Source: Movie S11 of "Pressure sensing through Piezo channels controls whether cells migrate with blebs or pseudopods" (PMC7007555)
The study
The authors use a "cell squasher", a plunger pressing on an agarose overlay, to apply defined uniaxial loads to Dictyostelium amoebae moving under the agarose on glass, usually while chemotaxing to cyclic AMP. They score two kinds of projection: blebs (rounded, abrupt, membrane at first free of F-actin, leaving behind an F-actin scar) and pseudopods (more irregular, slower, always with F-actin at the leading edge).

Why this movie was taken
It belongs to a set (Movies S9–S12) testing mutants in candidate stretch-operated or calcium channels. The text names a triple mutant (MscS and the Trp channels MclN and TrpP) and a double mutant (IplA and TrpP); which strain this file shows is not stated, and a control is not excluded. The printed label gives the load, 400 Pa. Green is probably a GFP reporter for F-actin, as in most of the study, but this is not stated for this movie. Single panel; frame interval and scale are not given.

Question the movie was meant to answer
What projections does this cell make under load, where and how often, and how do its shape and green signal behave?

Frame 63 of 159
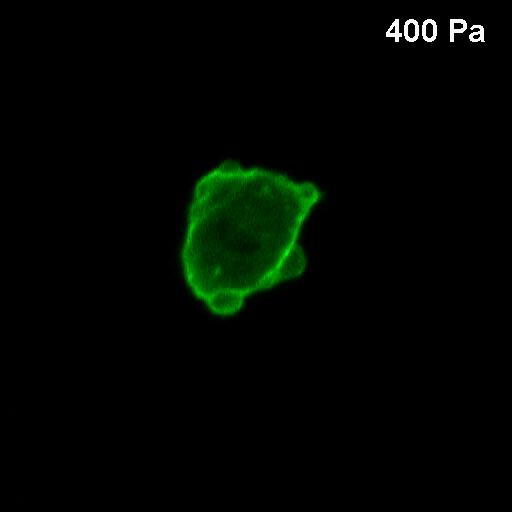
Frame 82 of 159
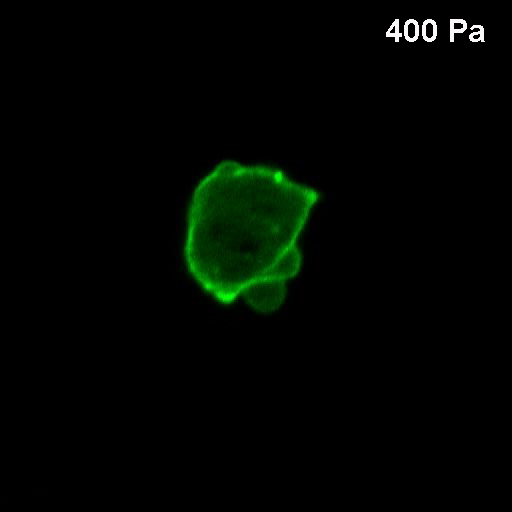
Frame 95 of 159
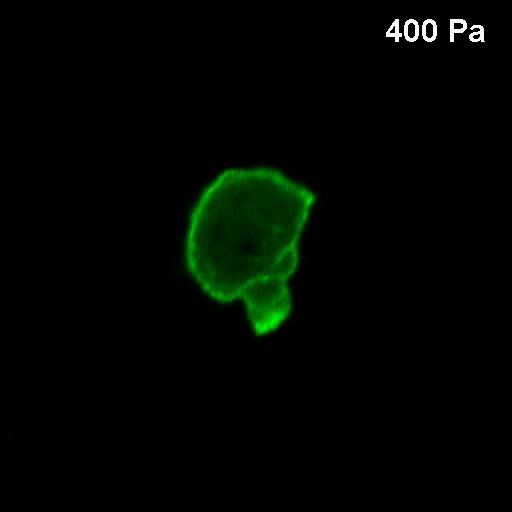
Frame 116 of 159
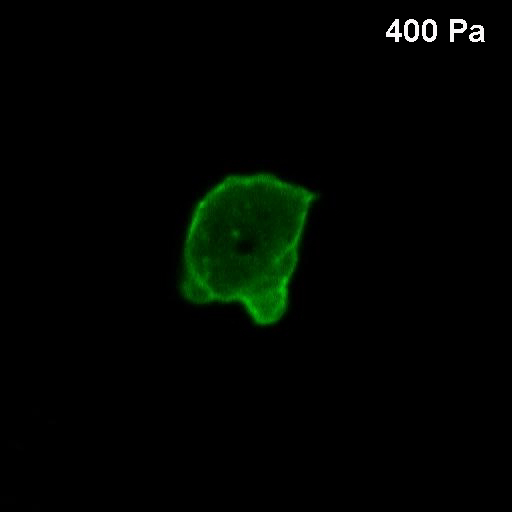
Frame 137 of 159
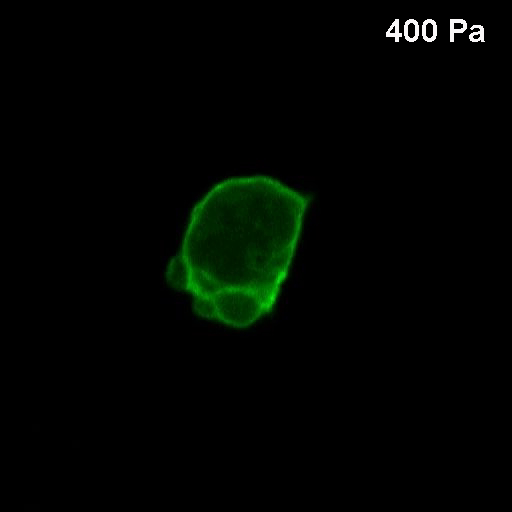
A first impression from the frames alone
Dense actin caps appear on stalled or shrinking projections, so the 'pseudopod' may be a retracting bleb. Seen: the end bleb concentrates reporter at its outer edge while shrinking to a knob (68-86). The angular projection keeps brightening at its tip as extension nearly stops (91-104). Its outer edge brightens again while it shortens (122-136). Arcs across the projection (91-104) look like stacked scars. Inference: one program may explain all three, in which a bleb re-forms cortex, loads actin at its far end and then contracts. This challenges the earlier note that a bleb became a polymerising front. The projection's early elongation and angular tip still favour polymerisation, so the case is open.

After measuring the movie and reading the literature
Three bright actin caps, not one programme
In one amoeba under pressure, most shrinking bubbles gathered actin at their far edge, but one of them gathered it on one side while still growing and lost it as it first shrank, so a single load-then-contract story does not fit all three events.

What cannot be tested comes first: there is one actin channel and one plane, so neither contraction nor polymerisation can be assigned.

Amoebae pressed under agarose push out blebs, bubbles of membrane that begin almost without actin and then build a cortex. The first reader saw three bright caps in this cell and proposed one story: re-form cortex, load the far end, contract.

The end bleb fits. It rests until frame 57, then its edge draws in from 48 to 31 pixels while its distal peak rises from 188 to 348. Summed signal in a fixed region falls, which suits compaction but does not prove it. Frame by frame, speed and brightening are uncorrelated (r=-0.03). Six of seven other bleb lines also brighten as they withdraw, though cortex refilling and merging with the body contribute. This is the known bleb cycle.

The angular projection does not fit cleanly. It begins as a dim, abrupt bleb. On its right axis the tip brightens threefold while still advancing; at the centre a dim edge leads and brightening follows; on the left the edge advances with no peak. So 1 of 3 axes clearly shows actin rising with advance. Regional signal triples while area less than doubles. The cap peaks at stall, as the reader noted, but fades in the first retreat. The main inner arc was a former edge: it stays where the first rim lay. That allows a second bleb as well as an actin-rich front.

The third brightening is on the projection's right flank, starting as a new bleb appears beside it at frame 117, and it reverses after frame 130 while retreat continues. Contraction and passive squeezing both remain possible.

One wild-type projection in S3, marked as a bleb by the authors, gains an outer cap late in its growth and dims as it first shrinks. Later it brightens again while shrinking, which favours the reader. The other movies were not scored.

SI Fig. S6 and the legend identify this strain as the IplA/TrpP double mutant with LifeAct-GFP. The passages read describe rapid cortex re-formation but no distal cap or conversion.

I conclude, at about 60%, that the events are not one programme: ordinary retraction, a one-sided bleb-to-actin-rich change in one projection, and an unresolved flank. Mixed protrusions are known, and the likeliest Dictyostelium precedent could not be opened. Interest is modest.

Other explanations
1. One load-then-contract programme (the reader's), about 20%. For: 6 of 7 other lines brighten while retreating; event 2's cap peaks at stall; its flank, and the S3 projection, brighten in later shrinkage. Against: on the right axis half the rise is reached at f87, during advance; the cap fades through first retreat; the flank dims after f130 though still retreating.
2. Event 2 is a second bleb from the first one's re-formed rim, with cortex thickening afterwards, about 20% as the whole account of event 2 (more as a contributor). For: arc stationary at the first rim; dim edge leads at left and centre. Against: actin-bright advance on the right, angular outline.
3. Focus, thickness or passive compression: under 10% for events 1-2, but not excluded for event 3 (new bleb beside it at f117). For: single plane, no volume marker. Against: while event 2's cap brightens, the old end cap and basal cortex dim.
4. Saturation, bleaching, repeated frames: do not explain the caps.

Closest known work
Nearest opened: PMC3989058 (passages): cortex assembles on a bleb, may stall it, and its contraction can retract it; blebs and lamellipodia combine and interconvert. Same as event 1 and as the general idea of mixed protrusions. Left as new: only the time course of one Dictyostelium projection under load changing on one side.
PMC9337749 (passages): re-formed cortex can retract a bleb or launch a consecutive bleb; covers event 1 and rival 2.
PMC5800805 (passages): Dictyostelium; actin polymerising behind formed blebs contains some Arp2/3 (citing Tyson 2014); weakens the novelty of actin loading on a bleb.
PMC5051935 (opened, search words gave no match).
Abstract openings only: PMC5010735, PMC4773234.
Not openable: PMC4136620, Tyson 2014 on blebs and pseudopods cooperating, the likeliest precedent; PMC4050732. Novelty is therefore not established.

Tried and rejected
Checks: crops in overview coordinates were black; redone in a check. A check line B ran off its end at 90 px; replaced by checks. The cortex-normalised census of a check was dropped because its rim reference jumps as dim blebs enter the mask; bleach-corrected values used. A check event 2 ROI is contaminated after f117 by the new bleb, and the event 1 ROI after about f93. My first draft said event 1 shows compaction and that the projection brightened 'continuously' during advance; both are narrowed here, since the ROI is fixed and 2 of 3 axes do not show early brightening. The late S3 re-brightening, omitted before, is now reported. Blebs 2, 3, 13, 14 and 15 of my list were not scored for retraction.

